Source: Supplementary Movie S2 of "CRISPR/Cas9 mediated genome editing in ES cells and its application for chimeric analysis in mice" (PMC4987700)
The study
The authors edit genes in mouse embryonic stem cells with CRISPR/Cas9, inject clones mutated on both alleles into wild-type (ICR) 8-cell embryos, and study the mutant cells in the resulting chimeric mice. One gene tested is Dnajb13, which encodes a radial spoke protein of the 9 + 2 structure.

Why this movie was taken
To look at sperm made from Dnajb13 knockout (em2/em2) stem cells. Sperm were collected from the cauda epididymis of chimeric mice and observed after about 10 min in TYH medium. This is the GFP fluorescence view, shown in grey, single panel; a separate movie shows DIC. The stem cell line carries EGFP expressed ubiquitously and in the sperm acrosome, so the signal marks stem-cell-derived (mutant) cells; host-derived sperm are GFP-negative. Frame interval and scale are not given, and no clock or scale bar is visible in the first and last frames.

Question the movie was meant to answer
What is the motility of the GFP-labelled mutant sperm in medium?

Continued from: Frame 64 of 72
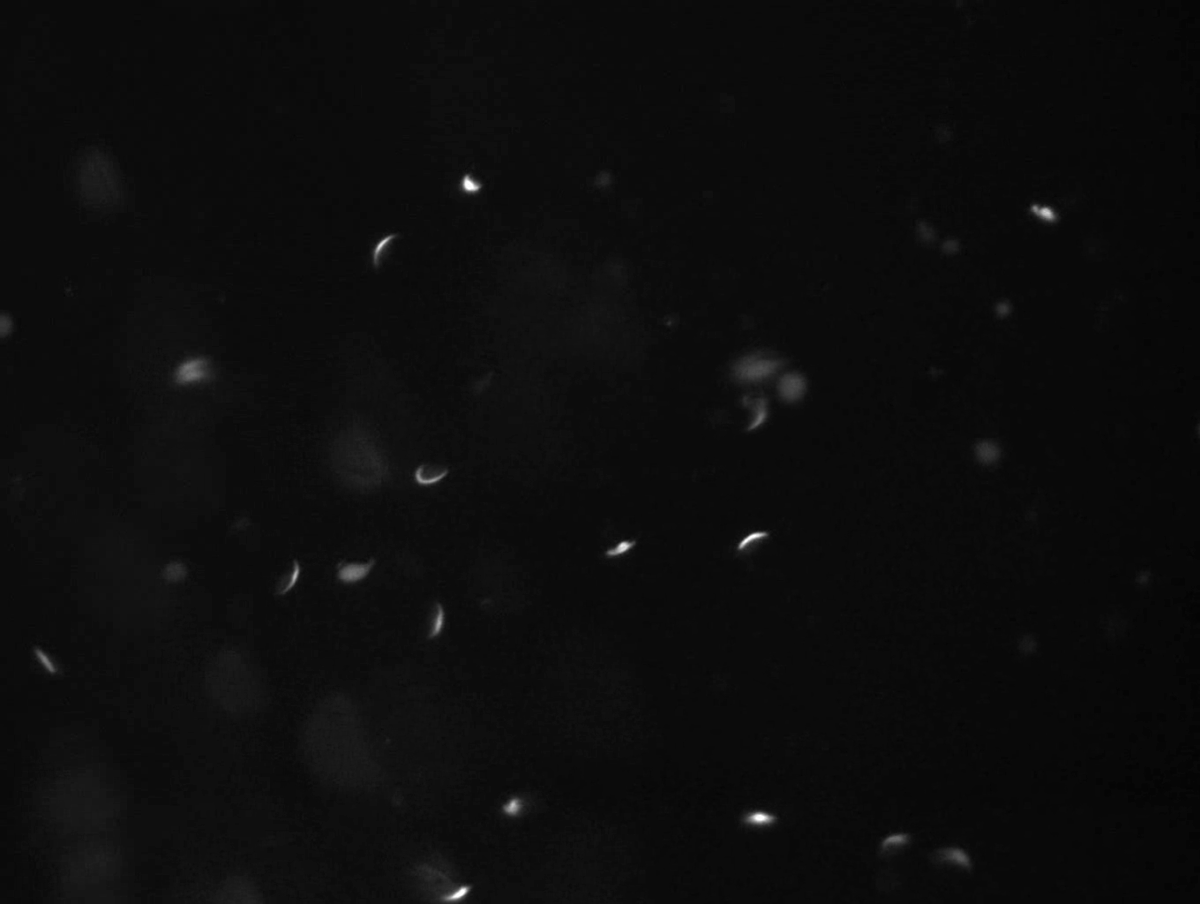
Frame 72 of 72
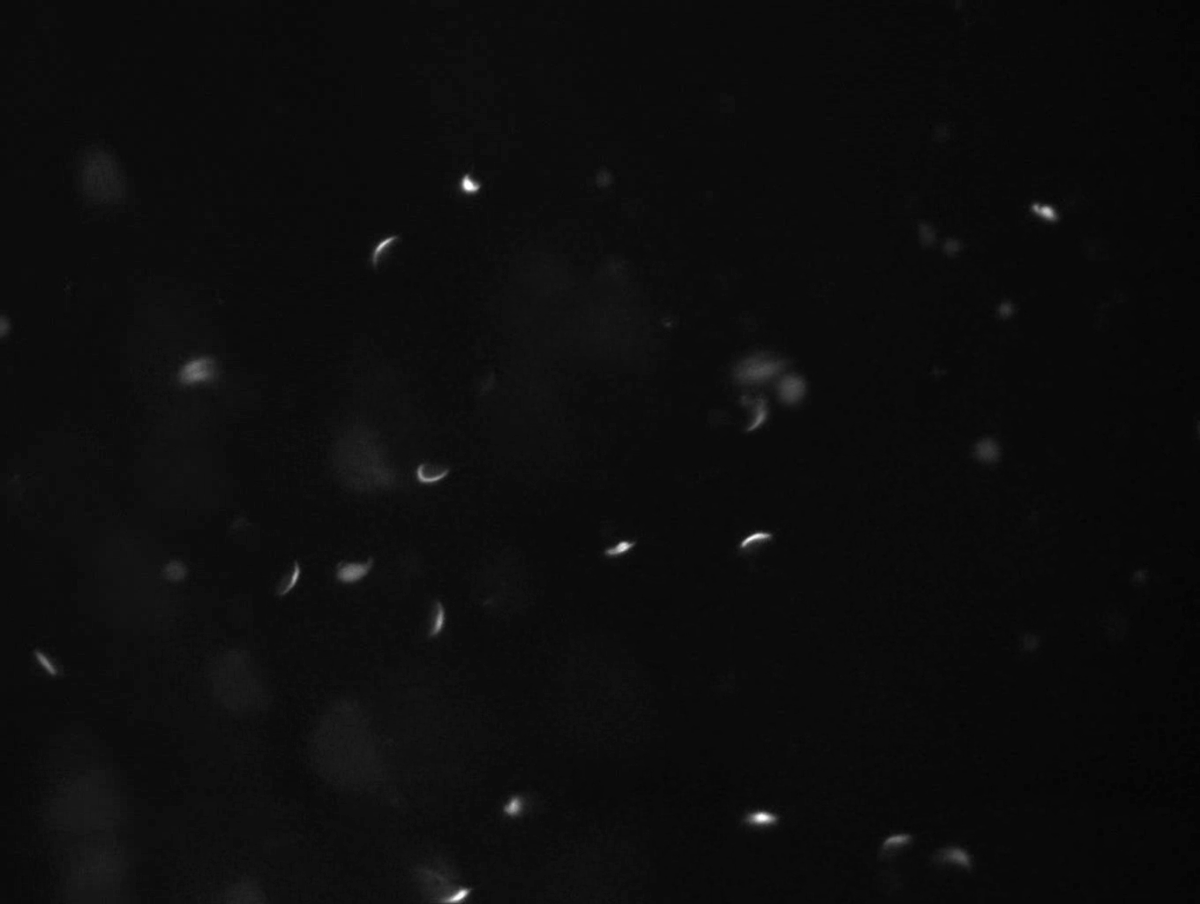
The mutant sperm end the movie as they began: no labelled head has swum away, and none beats from side to side. The sharp heads hold their places to within about a tenth of a head length. The moderately blurred head slides slightly farther, and the deep bodies near it drift the same way, so the remaining motion still looks like flow. The crescent below the middle group swings back by about eight degrees, and another crescent near the top turns a similar amount. The first is bare in DIC and the second is joined to rounded cytoplasm with no visible tail, so these reversals look like passive rocking.

Across the movie, labelled sperm in many orientations fail to progress, as expected of cells that mostly lack a full flagellum. In humans, DNAJB13 mutations are linked to ciliary dyskinesia and male infertility (PMC7256033), and variants in another spoke gene, RSPH1, can give malformed sperm flagella (PMC9981940). Losing a spoke protein may therefore harm the tail's structure as well as its control. The cause remains inferred here: separating failed assembly from later breakage, sticking or death needs electron microscopy of testis, a viability test and motile host sperm from the same sample. Acrosomal EGFP persists, giving no sign that the caps have emptied.

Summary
A sperm swims when dynein slides the axoneme's outer doublets in a coordinated rhythm, with radial spokes carrying control signals from the central pair. Here acrosomal EGFP marks sperm from stem cells lacking the spoke protein DNAJB13. The authors caption them as tailless, and their DIC movie of the same field agrees: most labelled heads are bare or carry only a stub, a thin filament or rounded cytoplasm. No clock is shown, so times are frame numbers. From frame 1 to 72, about eighteen labelled heads stay in view and none swims away. Most sharply focused heads shift by less than half a head length. A blurred head to one side travels about one head length, and deep blurred bodies nearby go the same way, some by up to two, which fits flow. A compact head near the upper edge turns by about thirty degrees, mainly between frames 10 and 45. The crescent below the middle group rocks irregularly through a range of about twenty degrees: flat near frame 8, steep near 20, flat near 44, steep near 57, and flatter again by 72. The EGFP caps persist throughout.

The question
The labelled mutant sperm show no progressive motility. Comparing frames 1, 19, 37, 55 and 72, the same heads can be recognised near their starting places, and the largest displacements are shared with neighbouring bodies. The likely reason is that most have no full-length flagellum, so the main defect seen here is in building or keeping the tail. This movie therefore says little about how DNAJB13 controls a beat. The few long tails in the DIC view also drift without beating. The frame interval is unknown, there is no viability test, and no motile host sperm appears in either view. The movie therefore cannot show that DNAJB13 loss alone is responsible, or exclude small fast movements.

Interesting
First, a few heads turn and turn back without travelling, notably the bare crescent. Heads turn out of step with one another, the crescent's angle spreads with time much as in a random walk, and the smallest bodies jitter most. Thermal motion with slight flow probably explains this. My confidence in the movement is high, and in its cause moderate. Killed sperm in the same chamber, filmed at a known frame rate, would test it.

Second, many mutant heads keep a hook-like crescent of acrosomal EGFP although most lack a normal tail. Acrosome formation therefore seems to proceed without DNAJB13 while the flagellum fails. My confidence is moderate, because EGFP outlines only the cap. Electron microscopy of spermatids would show whether the axoneme is never completed or is built and then breaks, and an induced acrosome reaction would test function.

Third, several bare heads in the DIC view lack EGFP. They could be mutant sperm that did not inherit or no longer show the transgene, or damaged host sperm; my confidence in either is low. Genotyping sorted labelled and unlabelled sperm would decide, and chimeras made with unedited EGFP stem cells would show how many tailless heads arise without the mutation. The same control would test whether the EGFP-positive round bodies, probably droplets or shed germ cells, are more common with the mutation.

